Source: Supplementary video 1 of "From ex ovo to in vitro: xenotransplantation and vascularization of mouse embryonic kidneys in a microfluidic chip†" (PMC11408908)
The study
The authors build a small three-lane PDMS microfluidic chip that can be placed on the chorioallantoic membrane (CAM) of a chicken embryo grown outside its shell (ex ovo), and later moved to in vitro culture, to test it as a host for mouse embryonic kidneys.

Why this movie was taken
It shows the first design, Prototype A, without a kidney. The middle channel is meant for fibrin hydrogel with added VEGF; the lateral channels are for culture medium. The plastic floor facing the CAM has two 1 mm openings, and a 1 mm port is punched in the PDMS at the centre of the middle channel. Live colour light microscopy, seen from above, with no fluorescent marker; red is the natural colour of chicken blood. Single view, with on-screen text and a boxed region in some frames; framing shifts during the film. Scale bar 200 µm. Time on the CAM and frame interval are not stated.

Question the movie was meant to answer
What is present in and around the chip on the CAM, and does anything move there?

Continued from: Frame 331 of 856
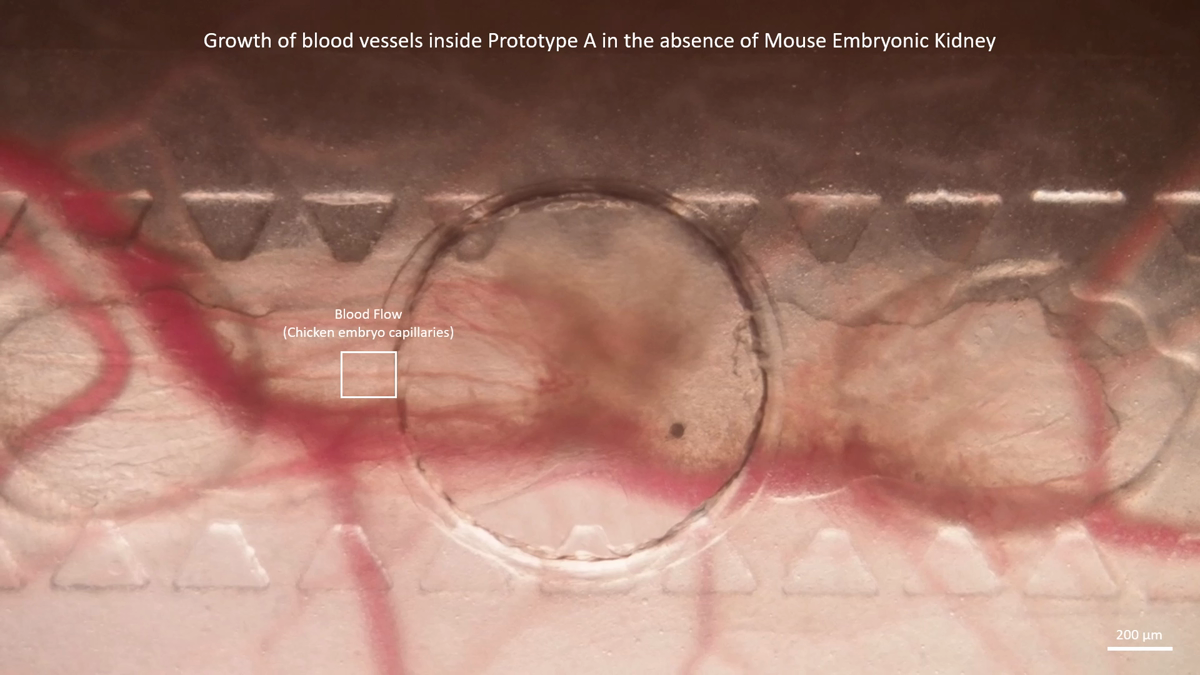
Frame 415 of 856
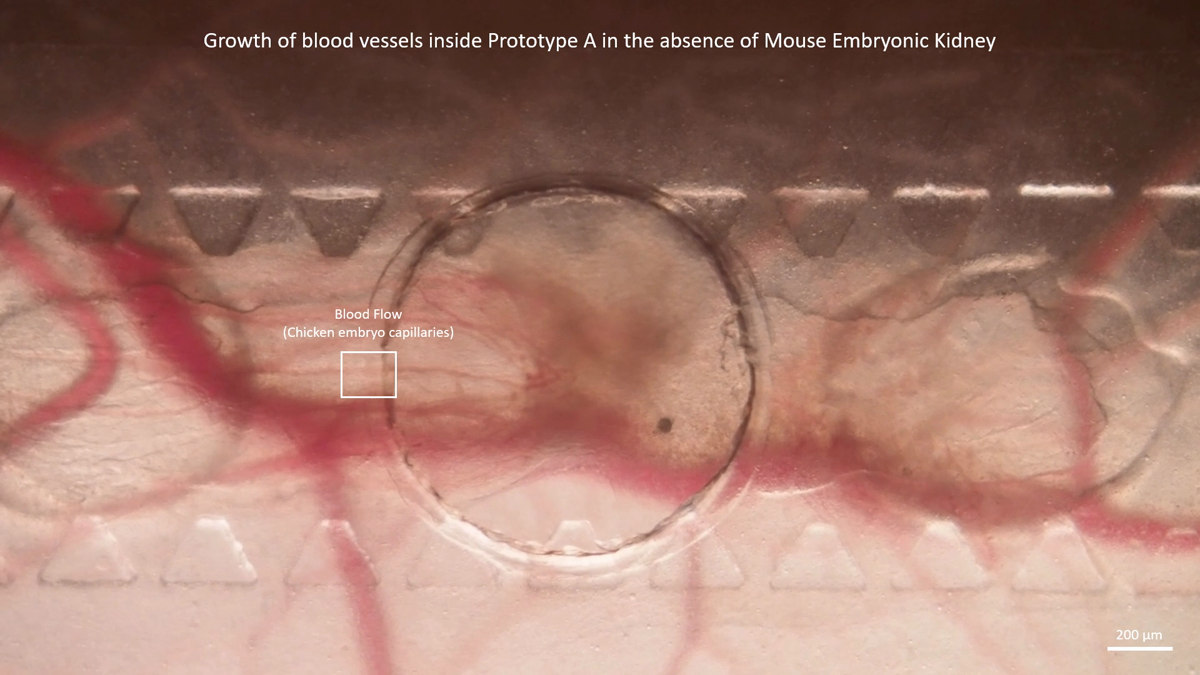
The chick capillaries remain perfused and hold their form: red-cell patches advance along the central strand toward the floor opening and in the opposite direction along the thin vessel over the deep trunk, while the strands reach the same points in the brownish mass and no blood leaks into the channel.

Membrane and chip drift about 20 µm along the channel and hold. Between about frames 357 and 371 they swing back by roughly 40 µm and return. They rest again until 403, and then reverse by roughly 70 µm within a few frames. Trunks, strands and posts shift together, so no tissue is stretched. The swing out and back suits a brief embryo or amnion movement, though handling could do the same. During the second rest the pair also rocks by about 7 µm every eight frames, which such large irregular swings cannot explain but a heartbeat can.

The dark speck under the port, of unknown nature, keeps its place beside the brownish mass, so it is not being carried by flow. The "Blood Flow" box overlaps the port edge again and encloses part of the perfused central strand.

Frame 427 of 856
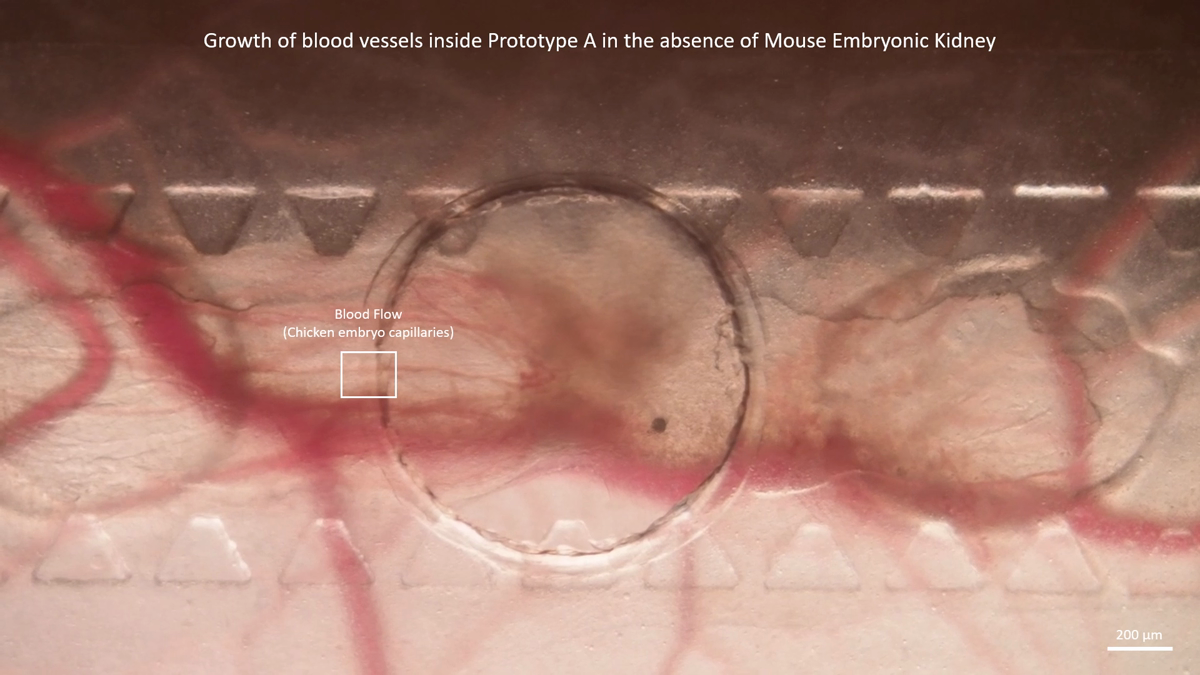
The chick vessels do not remodel over these twelve frames: the trunks keep their calibre, the fine strands reach the same points in the brownish mass, and the mottled tissue in the opposite opening gains no vessel. Membrane and chip move together by only about 15–20 µm along the channel, mostly in the first few frames, then almost stop. This is probably the tail of the larger stroke in my last note. Settling after an embryo or amnion movement or a stage or camera adjustment would fit, and the interval is too short to judge a repeated beat.

Blood still moves in the boxed central strand. Chick red cells are known to be roughly 10–12 µm long, only about three pixels here, so single cells are hardly resolved; what travels is uneven packing, with denser and sparser stretches of the red-cell column passing toward the floor opening. The strand itself appears about 25 µm wide, blur included, so several cells may pass side by side or the true lumen may be narrower. Steady average colour alone would not have separated flowing from stalled blood, but these moving stretches do.

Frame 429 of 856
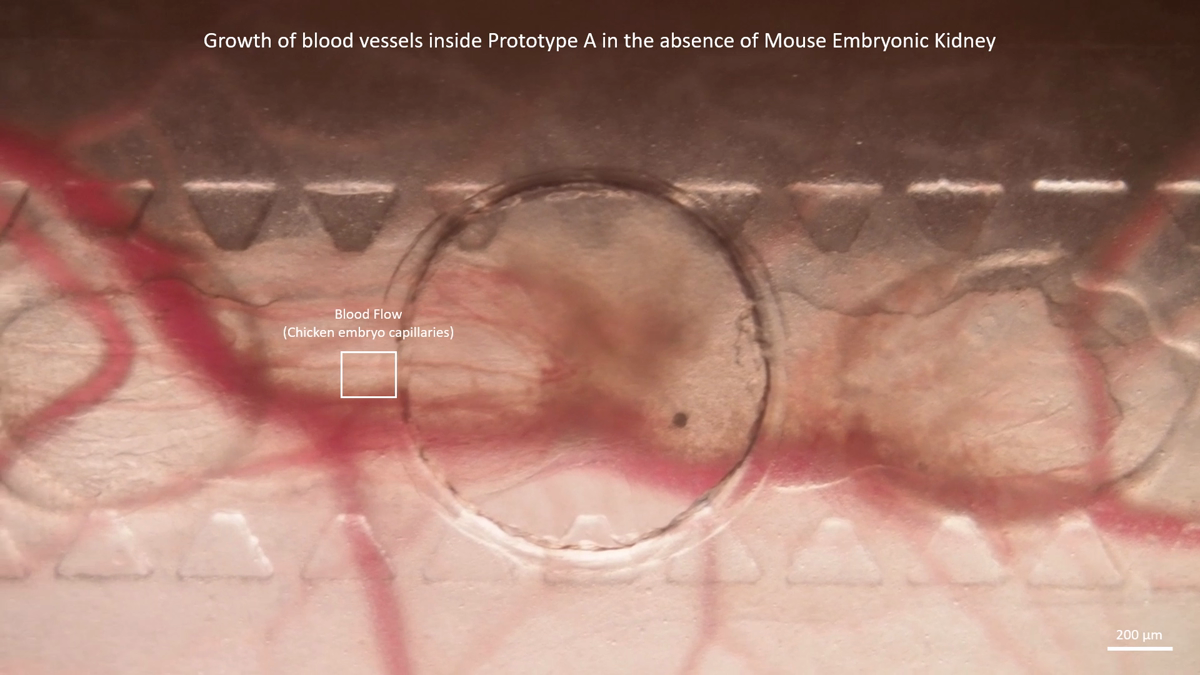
The chick vessels keep their calibre, filling and branching, while CAM and chip jump together by about 65 µm within two frames, mostly along the channel and slightly across it, reversing the small drift just before.

Deep trunks, fine strands, the brownish mass, the dark speck and the posts shift by about the same amount and the view does not turn, so no vessel is stretched and tissue does not slide against the chip. A stage or camera shift, or a knock to either, suits such a straight jump; an embryo kick or amnion contraction could also jolt the membrane and its load, and a cut in the film would look the same. No return stroke appears.

The jump spans about six chick red-cell lengths, so flow has to be judged relative to the vessel walls. The "Blood Flow" box now lies just outside the port over the central strand, where red-cell patches were moving in the preceding frames; two frames with this much displacement cannot show whether the flow alters during the jump.

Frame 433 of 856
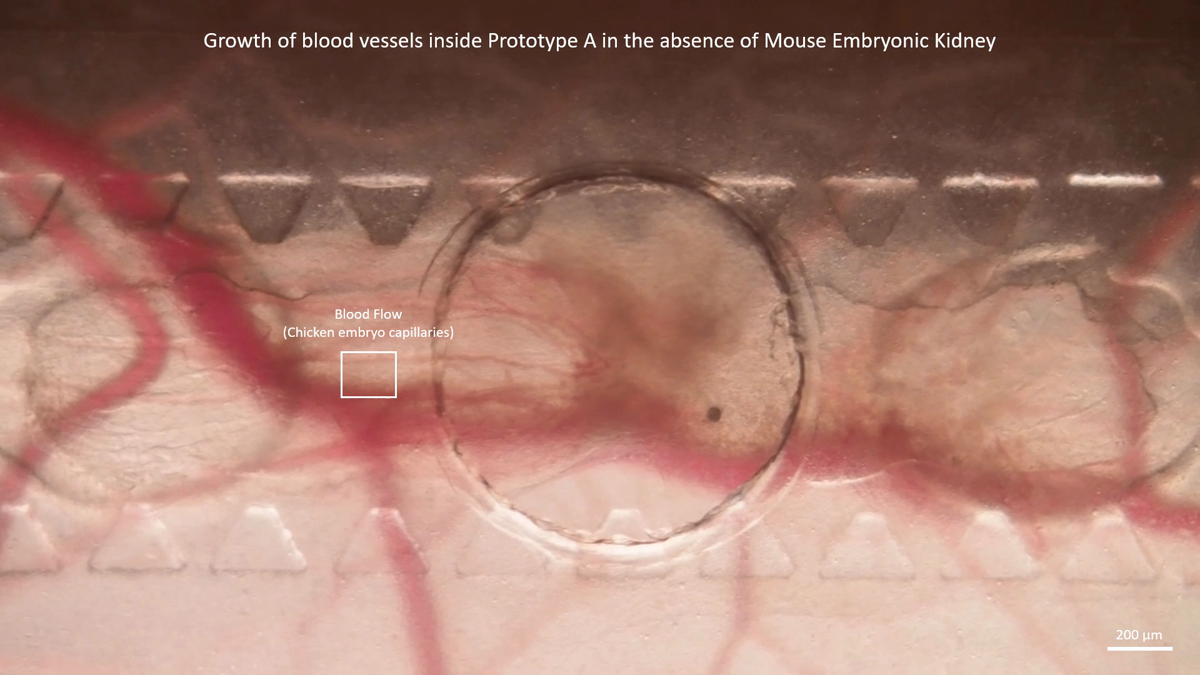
The chick vessels keep their calibre, branching and filling, while CAM and chip travel together by about 105 µm, mainly along the channel: roughly 40 µm in the first two frames and 60 µm in the next two. Deep trunks, fine strands, the dark speck and the posts shift equally, with very little turning, so no vessel is stretched. This continues the previous jump in the same direction, with no return stroke. Continued one-way travel in a straight line favours a stage or camera adjustment over a heartbeat, though an embryo or amnion movement carrying both remains possible.

The "Blood Flow" box now lies about 120 µm outside the port. It still crosses the central strand, but its lower edge is close to the blurred margin of a deep trunk, so blood colour there may come partly from the trunk as well as the capillary. The strand was perfused when the view was steadier; over four frames of fast travel its flow cannot be followed with confidence.

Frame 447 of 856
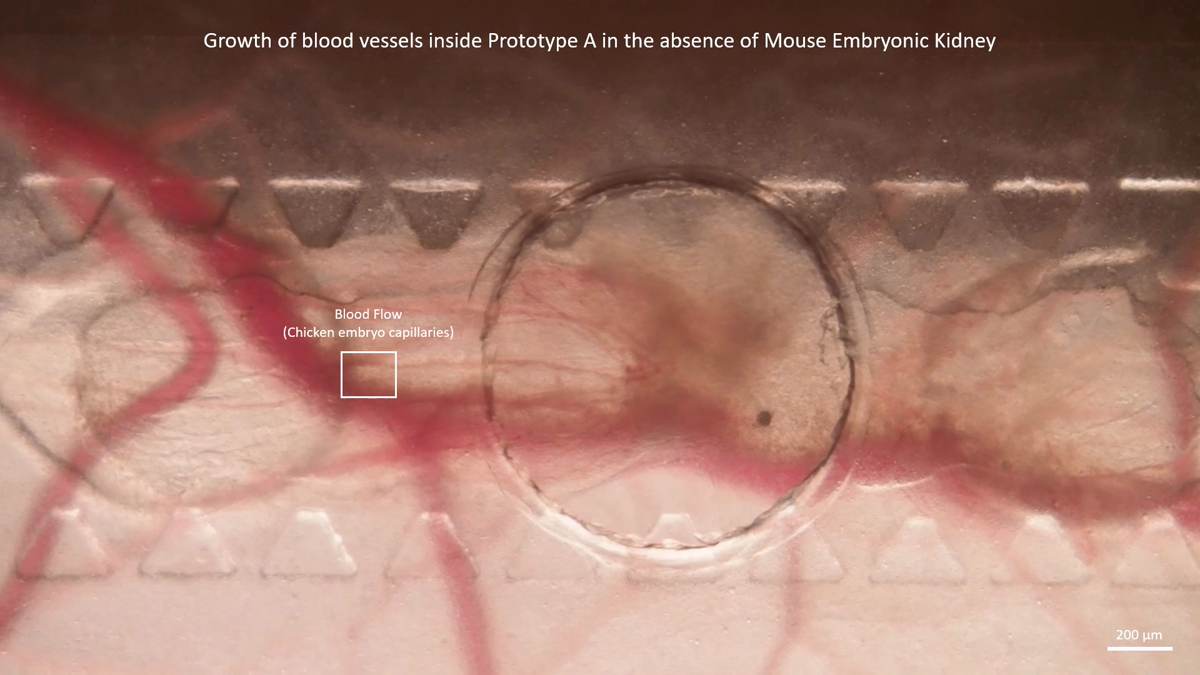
Blood still flows in the chick capillaries while the whole view moves: red-cell patches advance along the central strand toward the floor opening, and the opposite way in the thin vessel over the deep trunk. The vessels show no growth, regression or change in calibre.

CAM and chip keep travelling together along the channel, by about 155 µm with only a slight sideways component, averaging about 11 µm per frame. The pace is uneven, fastest in the first six frames, with a brief halt near frame 440. Speck, port, posts and deep trunks shift equally and the view does not turn, so the long one-way run favours a stage or camera shift, although embryo movement carrying both is not excluded.

The floor opening on this side is now better seen. A curved vessel crosses it, paler than the broad trunk beside it. A thinner blood column alone could explain that; a difference in oxygenation is possible, since CAM veins carry the oxygenated blood and look lighter than the arteries (PMC4696805), but artery and vein cannot be told apart here. The "Blood Flow" box now overlaps the blurred trunk margin beside this opening, about 270 µm from the port, so colour inside it no longer reports capillaries alone.

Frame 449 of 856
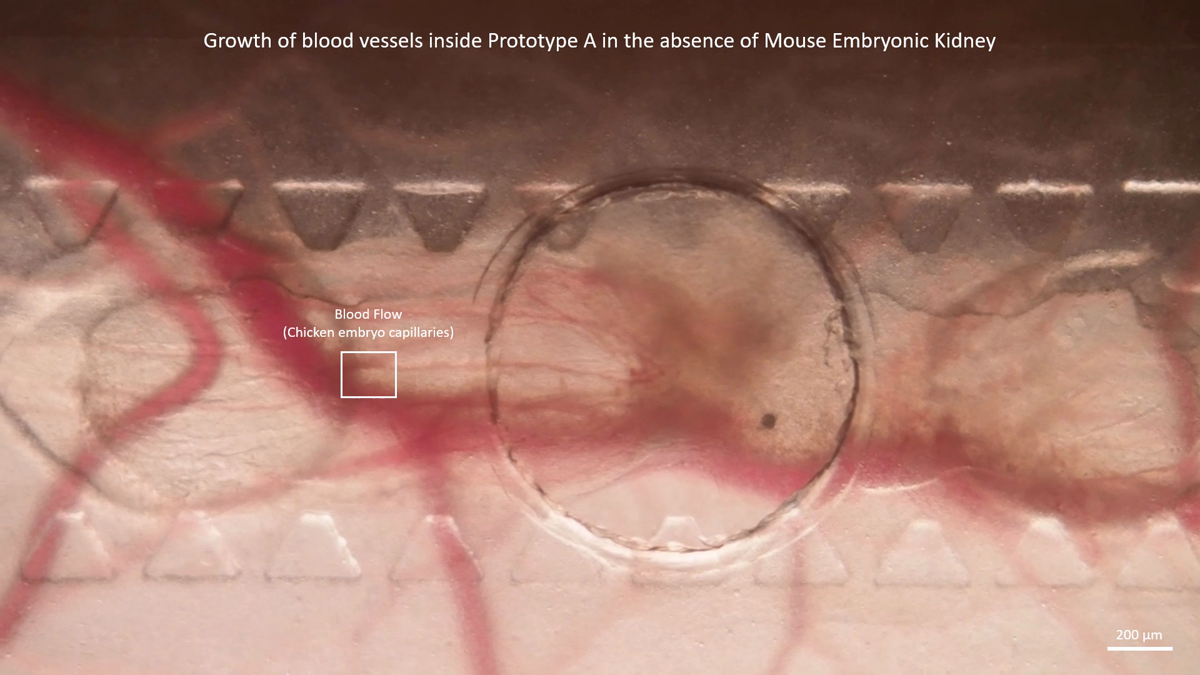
The chick vessels keep their calibre, filling and branching, as expected over two frames. CAM and chip move together by only about 15 µm, mainly along the channel. That continues the previous travel at a similar or slightly slower pace, with no return stroke and no turning; a stage or camera shift remains likelier than embryo movement.

The opposite floor opening needs a small correction: although most of its thin oblique lines look bloodless, the lowest strand is faintly blood-coloured and appears to meet the filled vessel along the far side of the opening. It could be a small CAM branch feeding or draining this patch, and so a possible source of sprouts into the channel, but overlap at different depths would look the same. No directed red-cell movement can be followed in it, unlike the perfused central strand on the other side of the port, so whether this branch carries flow remains open.

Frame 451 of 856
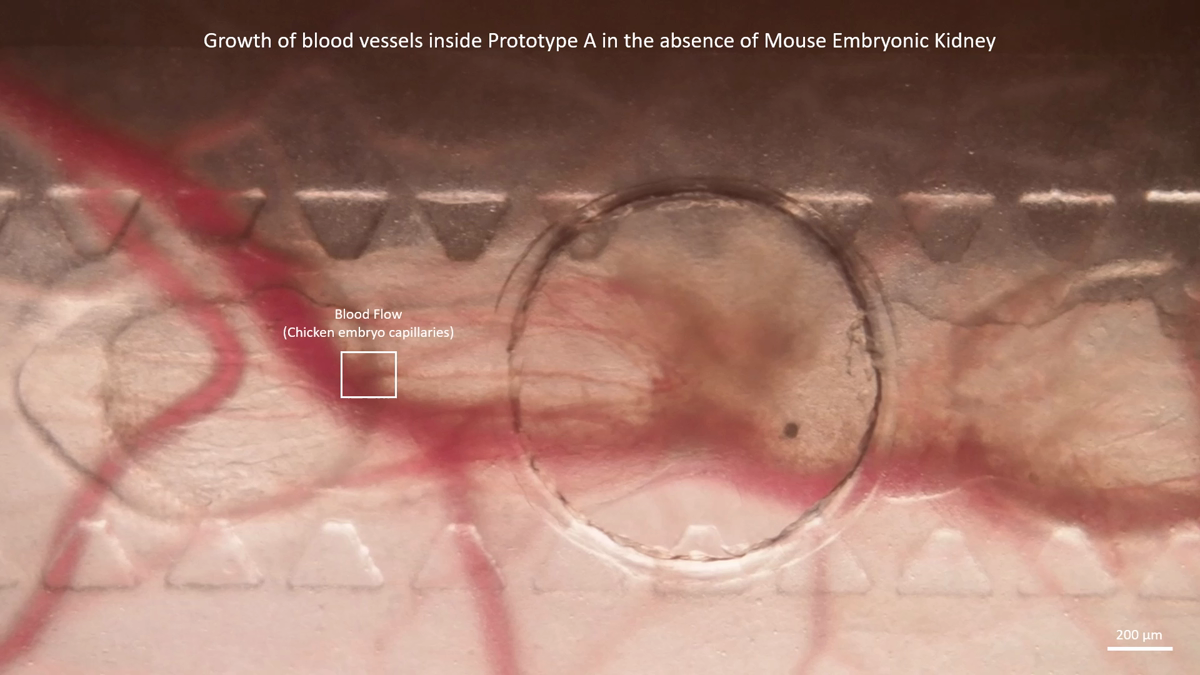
The chick vessels keep their calibre, branching and filling, while CAM and chip move together by about 75 µm over these two frames, mostly along the channel with a smaller component across it. This is several times faster than the preceding 15 µm, in much the same direction and without a return stroke. Deep trunks, fine strands, speck and posts shift about equally, so no vessel is stretched. Uneven one-way travel still favours a stage or camera shift, although a jerk by the embryo or amnion could carry both.

The "Blood Flow" box now lies about 350 µm from the port, over more of the broad trunk's blurred margin, so most blood colour inside it probably comes from that larger CAM vessel rather than capillaries. The perfused central strand only enters its edge, and two frames of fast travel are too few to follow cells there. The faintly filled strand in the opposite opening remains, but its apparent junction has left the view, so whether it feeds that patch stays untested.

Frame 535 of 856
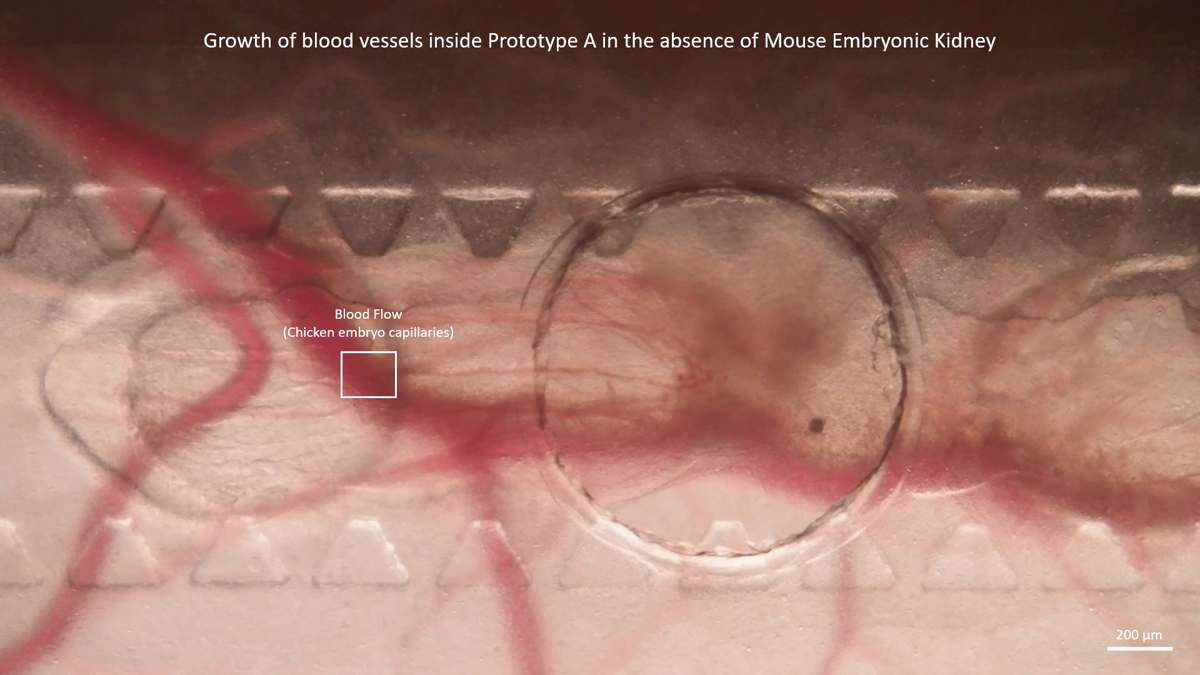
Blood flows steadily through the chick capillaries over this longer interval. Red-cell patches run along the central strand toward the floor opening at roughly 9 µm per frame, and in the opposite direction along the thin vessel over the deep trunk. No sprout extends and no blood leaks, so nothing here reports growth or regression.

CAM and chip move together by about 80 µm along the channel, in the same direction as before, plus a small early shift across it. The travel slows in uneven steps, takes a last step near frame 500, and ends by about frame 505. Trunks, strands, speck and port keep their alignment, with a turn of about 0.2° on the way, so a dish or stage adjustment coming to rest, or embryo movement, could explain it. Once the travel stops, a rhythmic rocking of several micrometres remains, about every eight frames, which fits the heartbeat.

The "Blood Flow" box, now about 440 µm from the port, lies largely over the broad CAM trunk, the host's supply or drainage vessel. The capillary flow is best seen not there but in the strands between the box and the port.

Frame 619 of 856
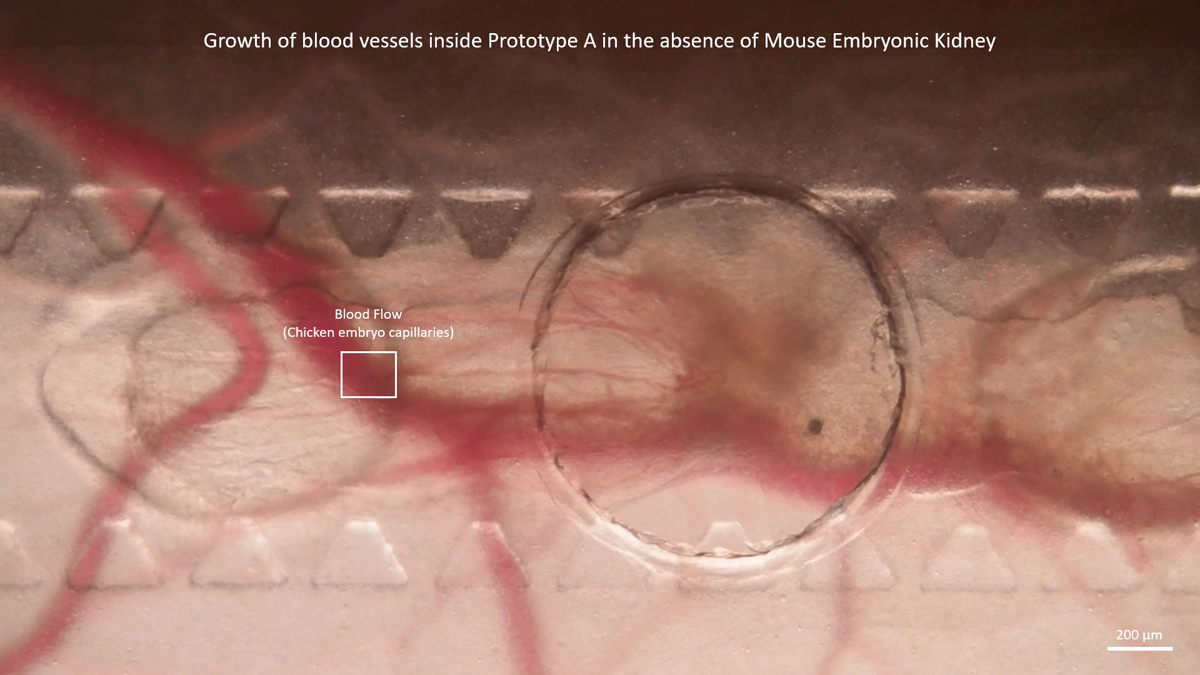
The embryo's heartbeat probably shows itself here: with the long travel over, CAM and chip return to nearly the same place but rock together by roughly 7–10 µm once every eight frames, with a minute turn each time. Port, posts, trunks and strands share the motion to within about a micrometre, so the membrane carries the chip as one load. At 30 frames per second, which is not stated, the rhythm would match a chick embryo's known heart rate; such regularity would be odd for a stage or a hand.

With the walls this steady, flow is clear. Red-cell patches run along the central strand from the brownish mass toward the floor opening at about 8 µm per frame. The thin vessel over the deep trunk carries blood the opposite way, and in the floor opening nearer the box fainter movement runs away from the trunk. Blood therefore reaches the brownish mass and leaves it through the strands, which argues for vessels within or beneath that mass.

The strands still reach the same points and their colour neither drains nor spreads, so perfusion continues without visible growth. Cells are not resolved in the broad trunk under the "Blood Flow" box, probably because its blood column is too dense and blurred.

